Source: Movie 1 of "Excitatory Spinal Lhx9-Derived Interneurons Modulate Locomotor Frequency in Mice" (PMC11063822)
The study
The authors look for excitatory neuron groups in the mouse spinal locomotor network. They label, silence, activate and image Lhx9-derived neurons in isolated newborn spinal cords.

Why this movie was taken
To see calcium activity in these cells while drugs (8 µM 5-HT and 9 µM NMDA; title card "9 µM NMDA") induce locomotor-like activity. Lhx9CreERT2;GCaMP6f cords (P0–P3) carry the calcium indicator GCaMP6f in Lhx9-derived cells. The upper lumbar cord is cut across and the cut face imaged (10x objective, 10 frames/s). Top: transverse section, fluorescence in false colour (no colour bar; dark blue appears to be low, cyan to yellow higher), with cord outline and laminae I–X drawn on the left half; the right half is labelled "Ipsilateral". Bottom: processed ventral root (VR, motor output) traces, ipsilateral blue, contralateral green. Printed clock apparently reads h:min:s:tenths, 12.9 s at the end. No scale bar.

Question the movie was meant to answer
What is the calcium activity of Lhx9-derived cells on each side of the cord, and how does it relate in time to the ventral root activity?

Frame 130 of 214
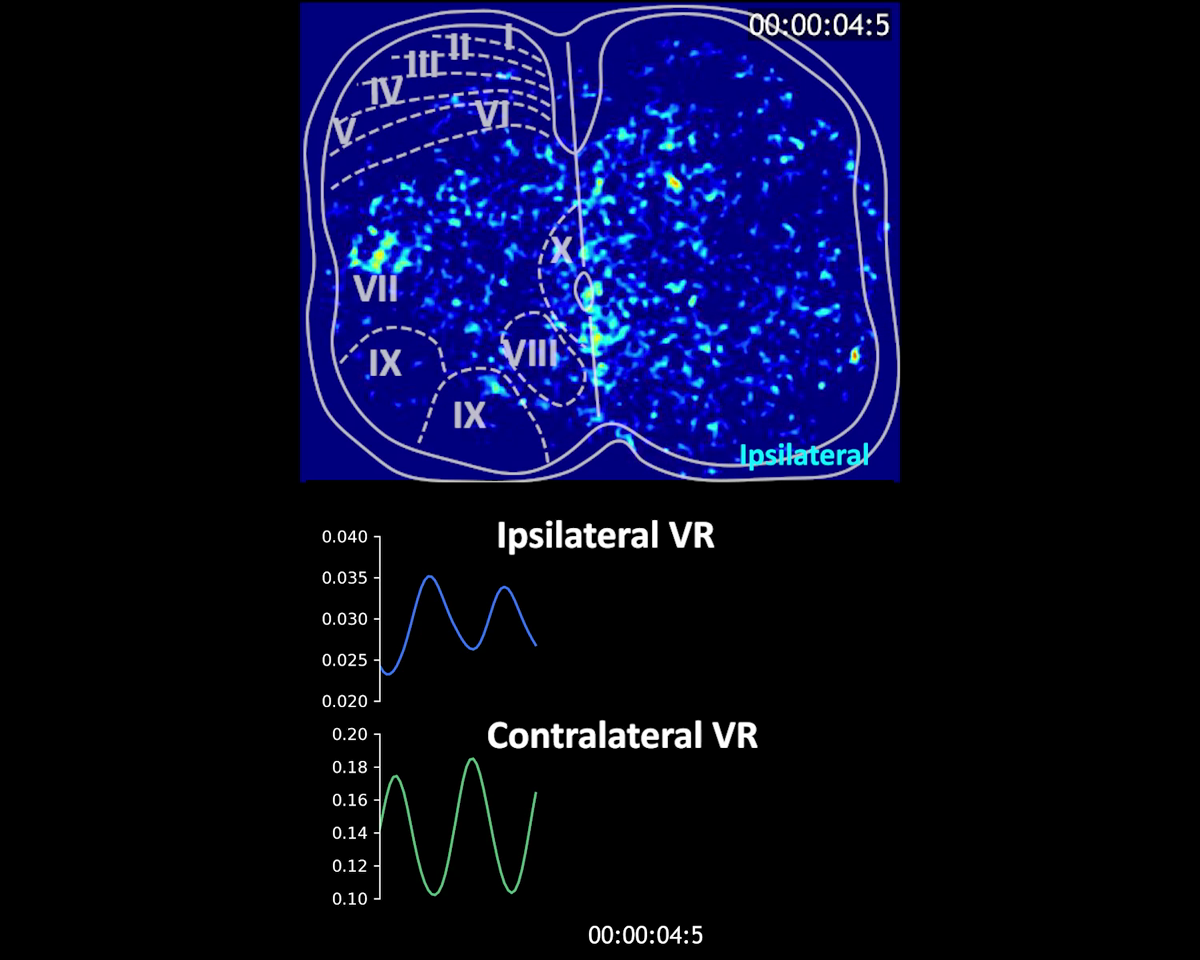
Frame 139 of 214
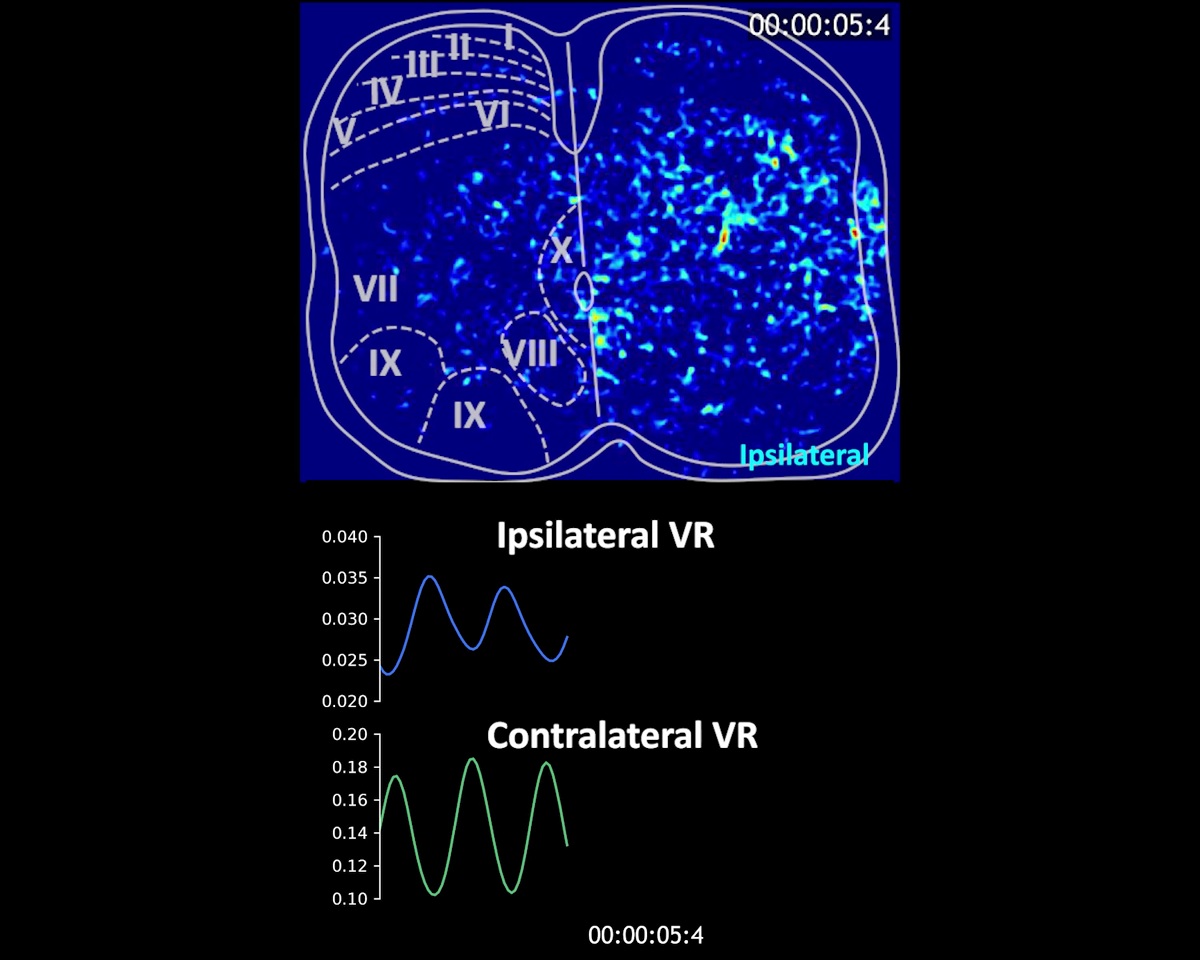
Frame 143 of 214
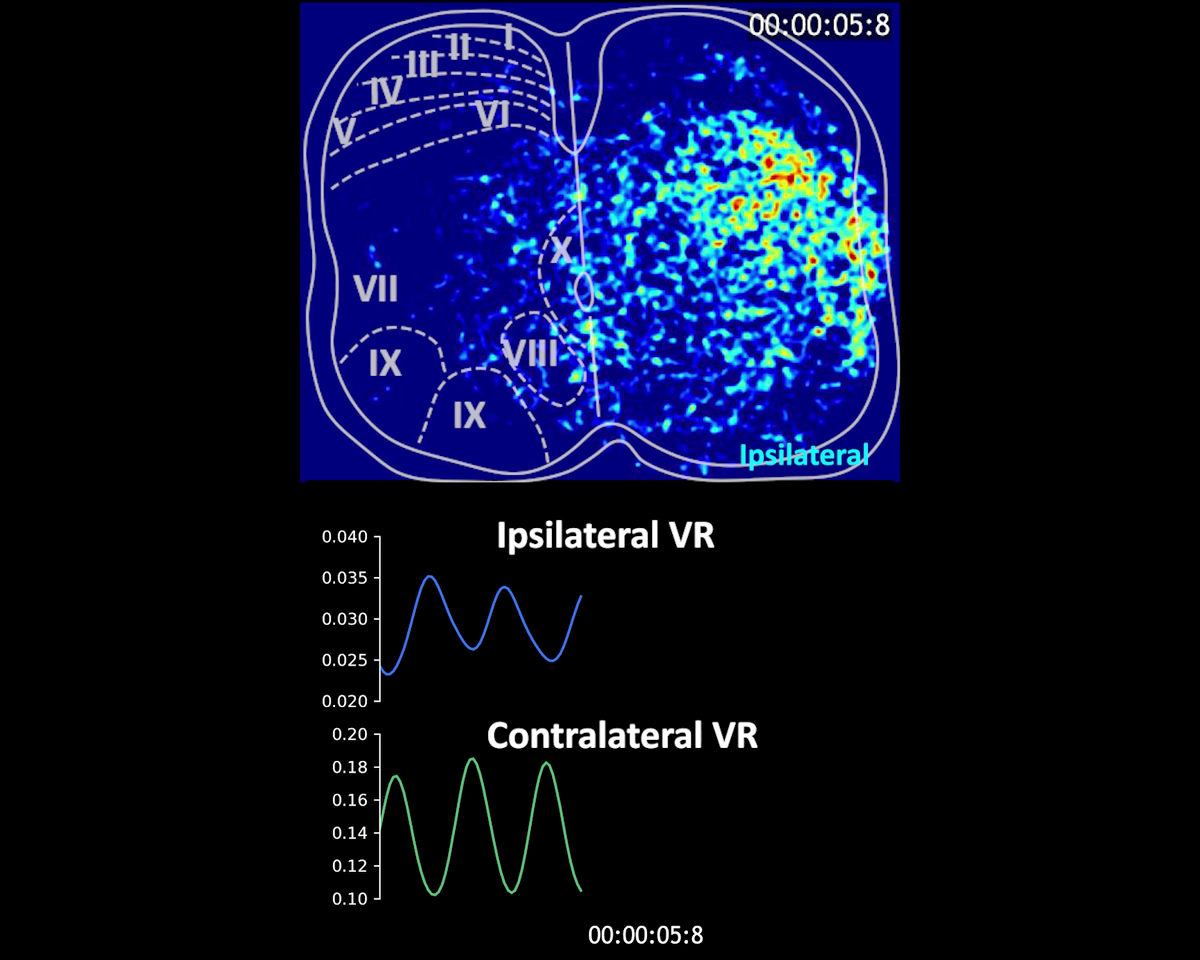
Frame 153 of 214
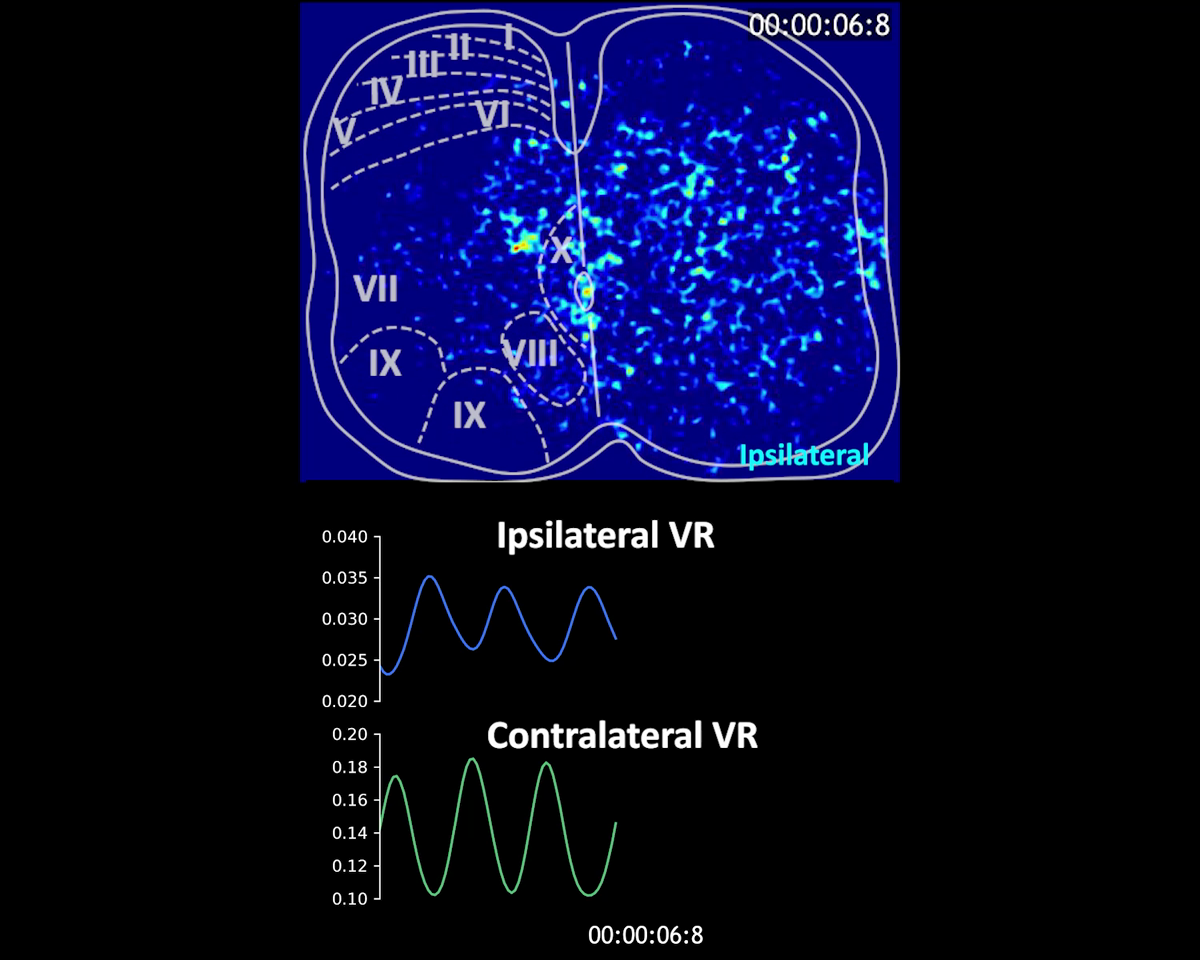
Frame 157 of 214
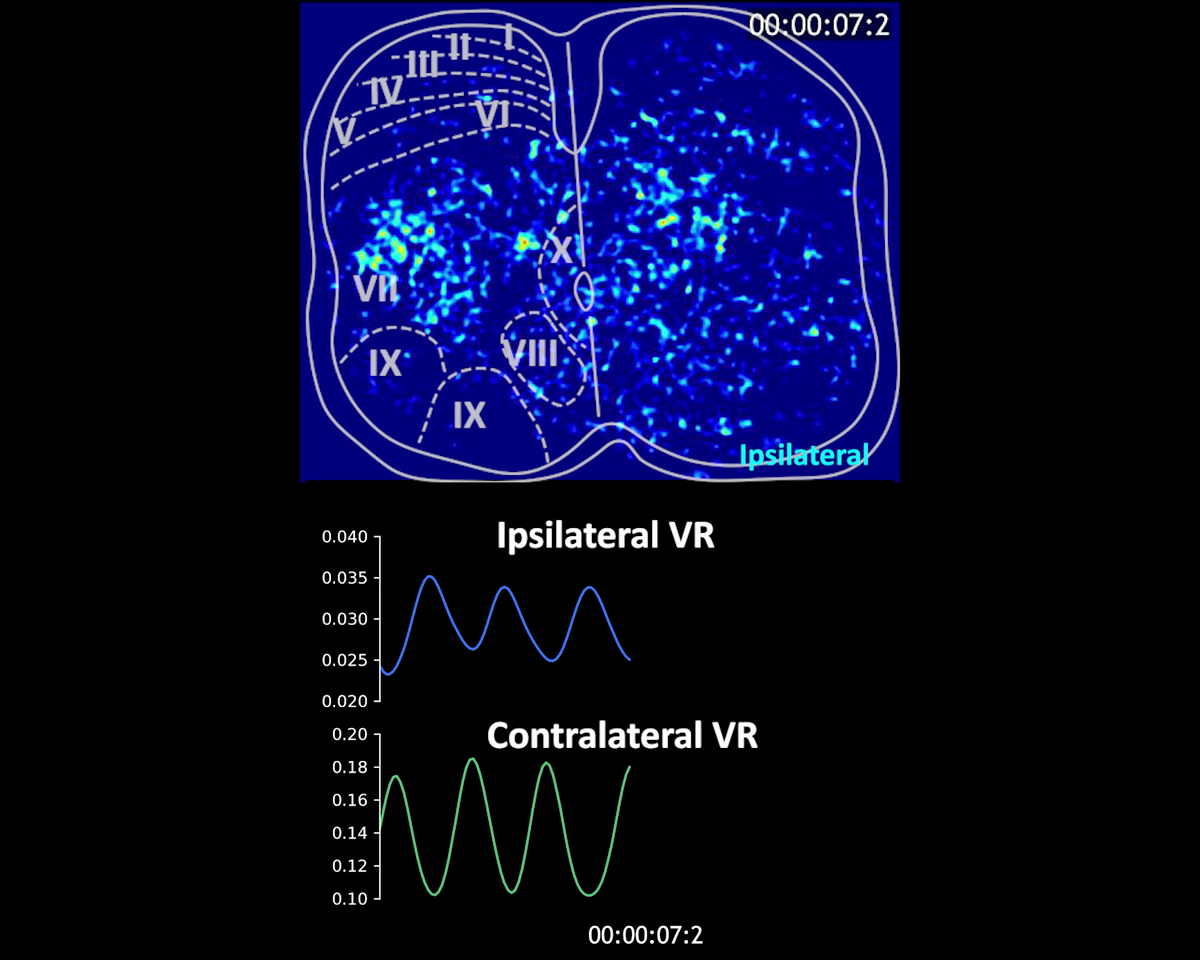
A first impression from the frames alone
A central ipsilateral group stays active, and may re-brighten, during the phase when its own side should be silent. Seen: a compact central patch remains at 4.6-5.0 s (frames 131, 135), when ipsilateral lateral grey is almost empty and contralateral lateral VII is bursting. At 7.0 s (frame 155) it stands out more than at 6.8 s (frame 153), although the ipsilateral root is falling. It persists at 7.2-7.4 s and weakly to 7.9 s. A central group is active again at about 9.9-10.1 s, before the lateral surge. Indicator decay cannot produce re-brightening, so the delayed shut-off proposed in Note 14 does not fully fit. Inference: some Lhx9-derived cells may be phased with the opposite side, receive crossed excitation, relate to an extensor phase that these flexor-dominated roots do not report, or belong to a subgroup that fires before the lateral cells. The population average would hide such a group.

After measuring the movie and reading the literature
Central glow likely baseline drift; one brief flash
A central patch on one side of a newborn mouse spinal cord seems to stay lit when that side should be quiet, but most of this glow is probably a slowly fading baseline under a patch that follows its own side's rhythm, leaving one real flash of about half a second seen in only one of five cycles.

What cannot be tested comes first: raw fluorescence, single cells, further cycles, a lower lumbar root and a second cord are all unavailable. The causes below are inferred; the counts are seen.

The first reader saw a central group of Lhx9-derived cells that stays active, and perhaps re-brightens, while its own side should be silent. Measured, this separates into two phenomena.

The first is a standing glow in the medial intermediate grey. It exceeds its surroundings in 5 of 5 contralateral phases, but about equally in the following ipsilateral phases (for example 14.6 and 15.6), and fades to about 2 units by 12 s. The Methods subtract a baseline averaged over the last 100 frames, and the display hides values below it. Gradual fading would then make bright tissue look active between bursts early on. Once clipping is reduced, peaks and troughs fall by similar amounts in the patch, midline, ventral and dorsal grey, as an offset predicts. The authors' own traces slope downward. Against this, raw patch peaks fall more than troughs, the fall is not smooth, and lateral peaks decline less, so waning central activity may contribute. Either way the patch's rhythm peaks with the ipsilateral root, and no ipsilateral block is antiphase, although the same test finds the contralateral side half a cycle away.

The second is a flash. At 7.0 s a spot about 35 pixels below the standing patch jumps from 22 to 45 units and fades within half a second, while its ring changes from 12 to 15. In a search over all central positions and times from 2 s, it ranks first. The reader was right that decay alone does not produce it. An extra burst in one or a few cells is the likeliest cause; no cell is resolved, and motion was tested only weakly. It occurs in 1 of 5 contralateral phases; the other 4 show no excess at that site. The patch at 4.6-5.0 s is at the standing location, with a different pattern. The supposed early start at 9.9-10.1 s is no more than the standing excess, and central cells do not consistently lead.

One event does not define a contralateral-phase or extensor-phase subgroup, or crossed input. The paper reports mostly in-phase activity, leaves medial grey blank in its phase maps and finds no rhythmic L4 signal. Out-of-phase and mixed cells are already described in rat lumbar cord.

Verdict: glow seen and probably a baseline and display effect; re-brightening real once; proposed subgroup not supported.

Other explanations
A. Stable contralateral-phase or extensor-phase subgroup. FOR: the flash falls at the start of one contralateral burst. AGAINST: absent at that site in 4 of 5 contralateral phases; the patch peaks with the ipsilateral root, phase 0.00, R2 0.38 at (396,204). About 0.05.
B. Regular crossed excitation. FOR: timing of one event. AGAINST: 4 of 5 contralateral bursts have none. As a regular input about 0.05; as cause of the single flash, untested.
C. Central cells lead lateral cells. FOR: earlier by about 0.1 s in 2 of 4 cycles. AGAINST: by 0.02 s in one, later by 0.03 s in another; frame interval is 0.1 s. About 0.07.
D. Slow decay from the ipsilateral burst only. FOR: fits the tail in general. AGAINST at 7.0 s: disk doubles in one frame, 22 to 45.
E. Noise or speckle for the flash. FOR: strong frame noise; first ROI z=1.3. AGAINST: Z 6.45, largest in the search; but other windows during ipsilateral bursts or early in the movie reach 5.0-5.8, so Gaussian probabilities do not apply. About 0.15.
F. Display renormalised at 7.0 s. AGAINST: ring rises only 12 to 15 and lateral region stays near zero.
G. Motion for the flash. AGAINST: no sustained displacement of two landmarks, a weak test on clipped ΔF. About 0.1.
H. Standing glow is true tonic firing that wanes. FOR: lateral peaks wane less than central ones. AGAINST: dorsal, ventral and midline tissue wane together. About 0.2.

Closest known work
PMC11063822 (source, opened): same data; reports in-phase ipsilateral activity and the F0 and baseline handling that would explain the standing glow. Left unreported: the single transient.
PMC3117791 (opened in passages; nearest independent result): neonatal rat, Fluo-4, horizontal section, 5-HT/NMDA; in-phase, out-of-phase and mixed-phase cells, with no flexor or extensor clusters. Same: off-phase or irregular cells exist in upper lumbar cord. Different: unidentified cells, other species and plane, single-cell phase statistics over 60 s. New here would only be that the labelled line is Lhx9, and one event cannot establish it.
PMC5269678 (opened in passages): Hb9::Cre-derived excitatory cells set frequency without altering phase; no calcium phase map in the passages read.
PMC6333440 (search abstract only): Shox2 connectivity.
Searches found no report of a central off-phase Lhx9 group; the index is limited to open papers.

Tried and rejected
1) Disk at (395,200): z=1.3 at 7.0 s; not the event centre, found later at (410,232). 2) Phase map for antiphase ipsilateral blocks: none; positive control, the contralateral region, comes out near half a cycle. 3) Additive-offset test: holds after probit, not in raw display units. 4) Central lead at burst onset: inconsistent over 4 cycles. 5) Pattern match of 7.0-7.2 s with 4.6-5.0 s and 9.8-10.1 s: r=0.06 and 0.11; positive control, a compact contralateral spot at (225,240), has frame-to-frame r=0.55-0.74. That spot makes its own slow transient at about 5.8-7.9 s, so irregular single events are not unique to this patch. 6) Look-elsewhere search: event ranks first. 7) Motion by landmarks: no sustained shift. 8) First script failed on an import.

